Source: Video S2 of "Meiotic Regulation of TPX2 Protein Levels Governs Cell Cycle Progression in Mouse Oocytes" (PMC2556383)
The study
The authors change the amount of TPX2, a microtubule-associated target of the small GTPase Ran, in mouse oocytes and film meiotic maturation in culture. These oocytes have no centrioles; microtubules come from multiple microtubule-organising centres.

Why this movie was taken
It is the high-expression case of an overexpression test; a companion movie shows low expression. A prophase-arrested oocyte was injected with cRNA encoding YFP-tagged human TPX2, then released from the drug milrinone so that maturation could proceed. High means around 6-fold above the physiological level. Top panel: transmitted light. Bottom panel: YFP-TPX2 fluorescence (white), which associates with microtubules and is used to follow spindle assembly. Widefield imaging, 20x objective, one image every 15 min, 62 frames. The printed clock gives hours after germinal vesicle breakdown (GVBD, loss of the oocyte's nuclear envelope); no time is printed on the first frame and the last reads 14 h. No scale is given. The green strip at the right edge is not explained.

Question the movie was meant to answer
With high levels of TPX2, where is the YFP signal over time, what structures does it form, and how does the oocyte progress through maturation?

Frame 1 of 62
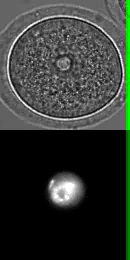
This mouse oocyte is still in prophase I arrest, with its nucleus (the germinal vesicle) intact and the injected YFP-TPX2 held inside it. Transmitted light shows a round nucleolus near the cell centre, granular cytoplasm and the surrounding zona pellucida, with no polar body visible. YFP-TPX2 fills a sharply bounded sphere around that nucleolus, while the cytoplasm is nearly dark at this display setting. That fits the known import of TPX2 by importins, which keeps it away from cytoplasmic microtubules.

Within the nucleus the protein is uneven: the nucleolus is a dim hole ringed by bright patches, and a short bright streak lies at the nuclear edge. The patches may be TPX2 on chromatin around the nucleolus, or assemblies favoured by its excess; without a DNA or tubulin marker I can't choose.

Normally, removing milrinone lets cAMP fall and CDK1 activate, and the envelope breaks down. Multiple MTOCs and Ran-GTP near chromosomes, which frees TPX2 from importins, then build a bipolar spindle. The spindle moves to the cortex, and the oocyte extrudes a polar body and arrests at metaphase II. The experiment asks whether about six times the normal amount of TPX2 disturbs where microtubules form, how the spindle is shaped, or whether division proceeds.

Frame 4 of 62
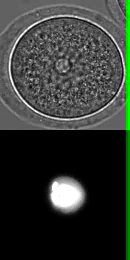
The oocyte is still in prophase after 45 min, and its nucleus keeps filling with YFP-TPX2. The nucleolus remains visible and the cytoplasm stays nearly dark, so the envelope still separates the two. The nuclear signal rises steadily without clear nuclear swelling, so the protein is becoming more concentrated, probably because the injected cRNA is being translated and the product imported. Lower turnover could also contribute: TPX2 is a substrate of APC/C in other cells, although whether Cdh1 or Cdc20 directs it there is disputed (PMC7328152).

The TPX2-rich region around the nucleolus expands into one mass. The nucleolar hole disappears largely because the display is saturated, so this does not show TPX2 entering the nucleolus. The streak at the nuclear edge thickens and comes to adjoin that mass. It could be TPX2 on microtubules or an MTOC at the envelope, where dynein is known to stretch MTOCs into ribbons before breakdown (PMC4501430), or a protein aggregate.

The nucleus also shifts toward the cell centre by about 4% of the oocyte's diameter and briefly becomes angular, returning close to round by 45 min. Cytoplasmic forces are probably moving and denting it, but its shape is not lastingly lost.

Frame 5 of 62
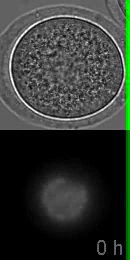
The oocyte has undergone GVBD, so TPX2 is no longer confined in a nucleus and can meet cytoplasmic tubulin. The round nucleolus has vanished from transmitted light, leaving a granule-poor central area, and the clock reads 0 h. The nucleolus is known to disassemble at this stage as CDK1 activity rises.

YFP-TPX2 has changed from a saturated, sharply bounded nucleus to a dim, wider, uneven cloud with a faint halo. Release and dilution into the much larger cytoplasm can explain much of this fading, though a display change may contribute, so it is not evidence of degradation. The dense mass and edge streak are no longer distinct, which argues against a rigid, permanent aggregate.

TPX2 nevertheless remains concentrated centrally. A freely diffusing protein should spread within minutes, so some is probably bound to early microtubules around the chromosomes or to nuclear remnants, unless breakdown happened just before this image. No spindle or poles are visible yet.

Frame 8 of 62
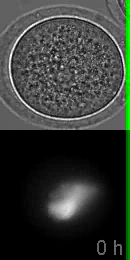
The oocyte is gathering TPX2 into a compact, irregular mass, most likely a dense microtubule array forming around the chromosomes. Within the first 15 min after GVBD the broad nuclear-sized cloud contracts into a blunt triangle, and over the next 30 min it brightens and stretches obliquely until it is nearly twice as long as wide. Contraction with brightening rules out simple diffusion and favours the earlier idea that TPX2 is binding a structure. New synthesis probably adds to the signal. Meanwhile granules move into the clear area left by the nucleus, leaving at most a small smoother patch near the brightest TPX2.

The array is lopsided, with one dense, blunt end and a fainter, tapering one, so it is not yet a symmetric bipolar spindle; tilt out of focus could account for part of this. Neither feature marks high TPX2. In the low-expression companion movie the array is also about twice as long as wide at this time, and a tubulin-labelled control oocyte from the same study has a lopsided, tapering array in its first hour. At this stage, then, the high dose shows no clear defect.

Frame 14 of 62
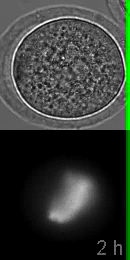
The oocyte first compacts its TPX2-rich microtubule array, then elongates it into a curved, spindle-like body. By about 1 h after GVBD the faint tapering end has drawn in, so the stretch at 45 min was transient, and a dense oval stays compact to about 1.5 h. It then lengthens to about half the oocyte's diameter, and by 2.25 h YFP-TPX2 is dimmer per area but more evenly spread along it, as expected if bound protein is shared over a larger structure. In the low-expression companion movie the array has similar proportions at this time, so elongation itself does not yet separate high from low TPX2.

The ends remain unequal. One narrows to a small bright tip, perhaps a cluster of MTOCs, while the other is broad, so two focused poles have not formed. Motors such as kinesin-5 probably push the microtubules apart, while excess TPX2 may bundle them and impair pole organisation. A smoother cytoplasmic patch overlies the array, consistent with granule exclusion. It stays near the cell centre, and no polar body has formed.

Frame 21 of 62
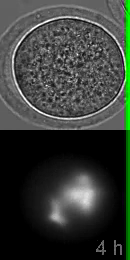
The oocyte's single TPX2-rich array thins in the middle and gathers into two unequal, still connected masses instead of maturing into a bipolar spindle. Between 2.5 and 3 h after GVBD, YFP-TPX2 leaves the middle, where it falls by about a third, and collects in a large rounded mass at the broad end, leaving a small wedge at the narrow tip. From about 3.5 h this arrangement is nearly stable, with a faint link between them, while the large mass becomes lobed.

The whole array keeps its length, so this looks more like local collapse and reclustering than poles being pushed outward. Excess TPX2 probably bundles microtubules around separate groups of MTOCs, outcompeting the forces that join them into two poles; the lobes may be extra foci. Anaphase is unlikely: it normally comes hours later (about 7.5 h in the low-expression companion movie), the split is unequal, and no polar body forms. Chromosome positions remain unknown, and part of the array could be bending out of focus. The evenly filled spindle-like body of 2.25 h was therefore only transient.

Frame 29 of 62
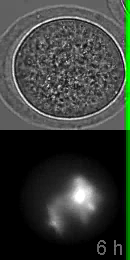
The oocyte is remodelling its array around one dominant TPX2-rich centre rather than building two matched poles. Between 4 and 5 h the faint link fills into a curved bridge, so the masses stay connected. From about 5.25 h YFP-TPX2 concentrates inside the large mass, already saturating there, and the saturated core grows nearly threefold in area by 6 h, with tapered projections around it, while the bridge and smaller mass fade and the latter looks ragged.

Minus-end-directed motors such as dynein or kinesin-14 may be drawing microtubules and MTOCs into this focus, with excess TPX2 crosslinking them. Chromosomes and their Ran-GTP could also favour growth there, and continued synthesis could add signal. Without tubulin or DNA markers I can't separate these, and widefield blur could make overlapping bundles look like one focus.

Normal oocytes usually have a bipolar spindle by 6 h, as the low-expression companion does; this array remains asymmetric and has not clearly moved to the cortex. No polar body has formed.

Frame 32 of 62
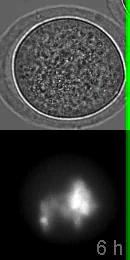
The oocyte's array and the cytoplasm around it begin to turn together, while the large mass divides its TPX2 between neighbouring foci. From 6 h granules circle the cell in one direction inside a motionless zona, by about 8-11° over 45 min and faster toward the centre, and the array turns the same way by about 20°. The cytoplasm may be swirling, perhaps stirred by the array, or the oocyte may be rolling. The swing of the small mass around the large one, at nearly constant distance, is thus at least partly carried by this motion and is no sign of poles being pushed apart.

By about 6.75 h the saturated core of the large mass becomes longer and less compact, while the projection beside it fills into a second bright lobe, so the single dominant centre has not lasted. TPX2 has probably been redistributed along bundled microtubules, or new microtubules have grown around another MTOC cluster, although rolling or tilt in widefield could also separate overlapping bundles. The small mass gathers its ragged signal into a round focus, perhaps clustered MTOCs acting as a minor pole. The faint bridge persists.

Excess TPX2 thus seems compatible with focusing locally but not with organising one bipolar axis. The oocyte remains round, without a polar body.

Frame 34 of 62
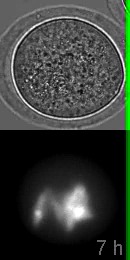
The oocyte's large TPX2 mass has gone back to a single dominant focus, but at a new site. At 6.75 h the old core and its neighbouring lobe were both bright. By 7 h the lobe has overtaken the core, and by 7.25 h it is a compact saturated spot while the old core has faded into the surrounding mass. The sharing of TPX2 between foci was therefore a step in a handover, not a lasting division.

Minus-end-directed motors probably pulled bundles and MTOCs together at the new focus. Tapered projections now extend from the mass like an aster, a shape that fits microtubules sorted around a centre. The small mass thins into a rod with its focus partway along, and the bridge narrows to a bent strand whose dimmest point loses about a tenth of its signal, so the two masses are now about as weakly linked as at any time since the array thinned.

Array and cytoplasm are still turning in the same direction, so rolling or a changed focal plane could contribute to the apparent handover. The array keeps rearranging within 15–30 min, so excess TPX2 has not frozen it. It still lacks a bipolar axis, and no polar body has formed.

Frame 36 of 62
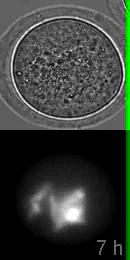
The oocyte keeps strengthening the focus it established by 7.25 h: over the next 30 min the saturated spot grows larger and rounder, while the surrounding mass keeps nearly the same brightness. This supports the handover idea, but the growth is not clearly at the expense of the rest of the mass. Local nucleation, or continued synthesis filling more binding sites there, explains it as well as microtubules being drawn in by minus-end-directed motors.

At the opposite corner of the large mass, a projection narrows and gains a small bright tip by 7.75 h. It may be a minor pole gathering around MTOCs, but it is far weaker than the main focus. The small mass goes the other way: its focus dims and becomes patchy as the rod tilts, so the clustering there was not stable, although defocus could contribute. The connecting strand persists and steepens.

The cytoplasm still turns the same way, though more slowly, so part of this tilting is carried motion. Since 6 h the array has crossed from one side of the oocyte's centre to the other, without reaching the cortex. It still has several unequal foci and no matched bipolar axis, and the oocyte has extruded no polar body.

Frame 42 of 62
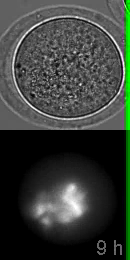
The oocyte is drawing out its dominant TPX2 focus again, and the whole array now turns back against its earlier direction. First the minor tip at the opposite corner of the large mass tightens into a distinct round focus by about 8.25 h, supporting its reading as a gathering pole. Then the saturated core lengthens into a rod, and by 9 to 9.25 h it has lost most of its saturation and merged with that focus into one bent, bright ridge. YFP-TPX2 has probably spread along microtubule bundles linking the two sites, perhaps as kinesin-5 slides them apart against inward-pulling motors; tilt or defocus could contribute. Loss confined to the core's peak gives little sign of wholesale TPX2 degradation.

The small mass resolves into two patches, while its connecting strand broadens and merges into the large mass. Between 8.25 and 9.25 h the line from the small mass to the round focus swings back by about 35° at nearly constant length. Granules have almost stopped circling by then, so the array is moving through the cytoplasm rather than being carried by it.

The array thus remains multifocal. The low-expression companion oocyte extrudes its polar body at about 8 h; none is visible here yet.

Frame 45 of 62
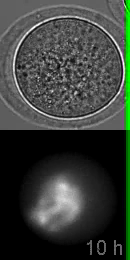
The oocyte is knitting its two TPX2-rich masses into one broad, continuous array, so microtubules are probably being shared between sites that had been only loosely linked. Between 9.25 and 10 h the old dominant core fades and the ridge softens. A strand from the small mass grows into a bright bundle reaching the middle of the large mass, while the small mass's second patch dims into an outer arc. Together they enclose a TPX2-poor gap.

Two foci now stand out at opposite ends, one being the minor tip that strengthened earlier. This looks more two-ended than before, but the foci turn relative to each other without moving farther apart, and a branched, looped body joins them rather than a fusiform spindle. Crosslinking by excess TPX2 may favour this fusion.

The peak dimming probably reflects spreading, perhaps with defocus; the cytoplasmic haze does not clearly fall, so APC/C-driven TPX2 loss is not established. No polar body has formed, consistent with delay before anaphase, possibly by the spindle checkpoint.

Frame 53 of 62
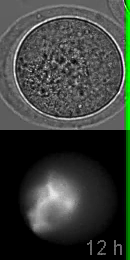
The oocyte does not keep a two-ended array: it pulls most TPX2 back to one side of the array, then spreads it into a three-armed structure. By 10.75 h the connecting bundle has faded and YFP-TPX2 gathers in a broad oval, which by 11.25 h has a small bright tip at one end, while the smaller mass becomes diffuse. The oval then thins into a ridge, and by 12 h a curved bundle again links it to the smaller mass, meeting it at a bright junction. Motors probably keep gathering and sliding bundles crosslinked by excess TPX2, with no stable pole pair to hold an axis, though tilt could contribute.

The array as a whole drifts off-centre toward the smaller mass, from about a fifth to nearly a third of the oocyte's radius, and the smaller mass now stretches to the oocyte margin, at least in projection. Relocation can thus occur without a bipolar spindle; actin, which drives normal spindle migration, is a likely cause but was not imaged. Coarse granules are concentrated on the array's side, perhaps organelles gathered around it, as mitochondria gather around normal spindles (PMC6959240). No polar body has formed even at 12 h, strengthening the case for failed or greatly delayed division.

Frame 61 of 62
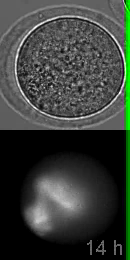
The oocyte ends the filmed period by sorting its three-armed array into two unequal bodies, still without a bipolar spindle spanning both. Between 12 and 12.75 h the curved bundle blurs into a broad bridge. Within the larger mass, the former junction and the opposite tip then merge by about 13.25 h, and by 13.75 h YFP-TPX2 forms a smooth, straight bar. Microtubules there have probably aligned as motors slide TPX2-crosslinked bundles together, though defocus could smooth the foci. The bar is spindle-like, but its ends are blunt.

The smaller mass stays at the oocyte margin and gathers into a rounder body with its own focus, linked to the bar only faintly; coarse granules remain around it. This split is unlikely to be anaphase, because two masses have repeatedly joined and parted for hours and no cleavage furrow appears. Substantial TPX2 persists and no polar body is visible at 14 h, past the usual time, which fits meiosis I arrest or long delay; checkpoint activity was not tested here.

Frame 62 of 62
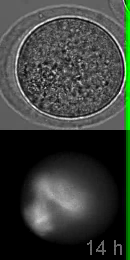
The oocyte is still remodelling its TPX2-rich array in the last 15 min, so the straight bar was no more a settled spindle than the shapes before it. The bar widens and softens, losing its bright end. YFP-TPX2 has probably spread as bundles splayed or slid, although slight tilt or defocus would look the same. The smaller mass stays at the oocyte margin with its own focus, still faintly linked to the bar, and coarse granules remain around it.

Across the film, TPX2 moves from the nucleus onto a presumed microtubule array that forms quickly, then repeatedly gathers, thins and rejoins. Its total signal climbs about 2.5-fold from GVBD to 12 h and then holds, so the excess is never cleared. The low-expression companion oocyte builds a bipolar spindle with two bright poles and extrudes a polar body at about 8 h, whereas this oocyte undergoes GVBD but shows no polar body by 14 h, consistent with meiosis I arrest or long delay. Excess TPX2 thus appears to support assembly and local focusing but not one stable bipolar axis, probably by overbundling microtubules or unbalancing motors at the poles. With one oocyte per dose this is a contrast, not proof, and tubulin and DNA markers would be needed to test the mechanism.

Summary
The mouse oocyte imports TPX2 into its nucleus during prophase and releases it at GVBD, when TPX2 can promote microtubule assembly, normally near chromosomes under Ran-GTP control. Here YFP-TPX2 fills the germinal vesicle around the nucleolus, brightens for about 45 min, and disperses partly at GVBD (0 h). Within an hour it contracts onto a compact mass, presumably microtubules, which elongates into a curved, spindle-like body by 2.25 h, much like the array of the low-expression oocyte at that time. The difference comes next: by 3.5 h TPX2 occupies two unequal masses joined by a variable link. From about 5.25 to 9 h foci strengthen, hand over dominance and fade, probably as motors move crosslinked bundles. Between 6 and 8 h the cytoplasm turns in one direction and the array turns with it; the array then turns back through nearly still cytoplasm. The masses fuse into a looped array by 10 h, which shifts off-centre, becomes three-armed by 12 h, and sorts into a bar and a body at the oocyte margin by 13.75 h. The bar is softening again at the end. Total YFP-TPX2 signal rises about 2.5-fold from GVBD to 12 h, then holds. The oocyte stays undivided, without a visible polar body, at 14 h.

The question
The movie answers this largely for one oocyte. Location is clear: TPX2 is nuclear before GVBD (frames 1–4), then enriched in a central array over a cytoplasmic haze, with the array moving off-centre and one part reaching the oocyte margin late (frames 53–62). It forms a transient spindle-like body (frame 14), then unequal, multifocal masses (frames 21–45), and never a stable bipolar spindle. The oocyte completes GVBD (frame 5) but shows no polar body through frame 62, consistent with meiosis I arrest or long delay. The low-expression companion oocyte instead forms a bipolar spindle with two TPX2-bright poles and extrudes a polar body at about 8 h. This contrast points to the dose of TPX2, but one widefield oocyte per dose, without tubulin or DNA markers, cannot establish true spindle architecture, chromosome alignment, checkpoint activity, or that excess TPX2 alone caused the defect.

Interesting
1. TPX2 forms perinucleolar patches and a streak at the nuclear edge before GVBD. They could mark chromatin binding, early microtubule assembly, an MTOC at the envelope or excess-driven aggregates. In plant cells, overexpressed TPX2 builds microtubule bundles in and around the nucleus (PMC3808333). The structures are clear, their identity is not. Imaging DNA and tubulin, with nocodazole and low expression, would separate these.

2. The dominant focus changes site within about 30 min (6.75–7.25 h). MTOCs may compete for microtubules without settling into two poles. It happens while granules circle the cell (6–8 h), so rolling or tilt could mimic a handover, and I am only moderately confident in it. Whether the array stirs the cytoplasm or the oocyte rolls is also open. Three-dimensional imaging with pericentrin and tubulin markers, plus dynein or kinesin-5 inhibition, would test both.

3. The array drifts off-centre, and coarse granules concentrate on that side from about 7–8 h; one mass reaches the oocyte margin by 12 h. Actin may move the array without a bipolar spindle, microtubules may gather organelles, or the cytoplasm may be polarising around displaced chromosomes. The association is visible, but a causal link is a guess. Organelle and DNA markers, with brief nocodazole or actin inhibition, would test it.

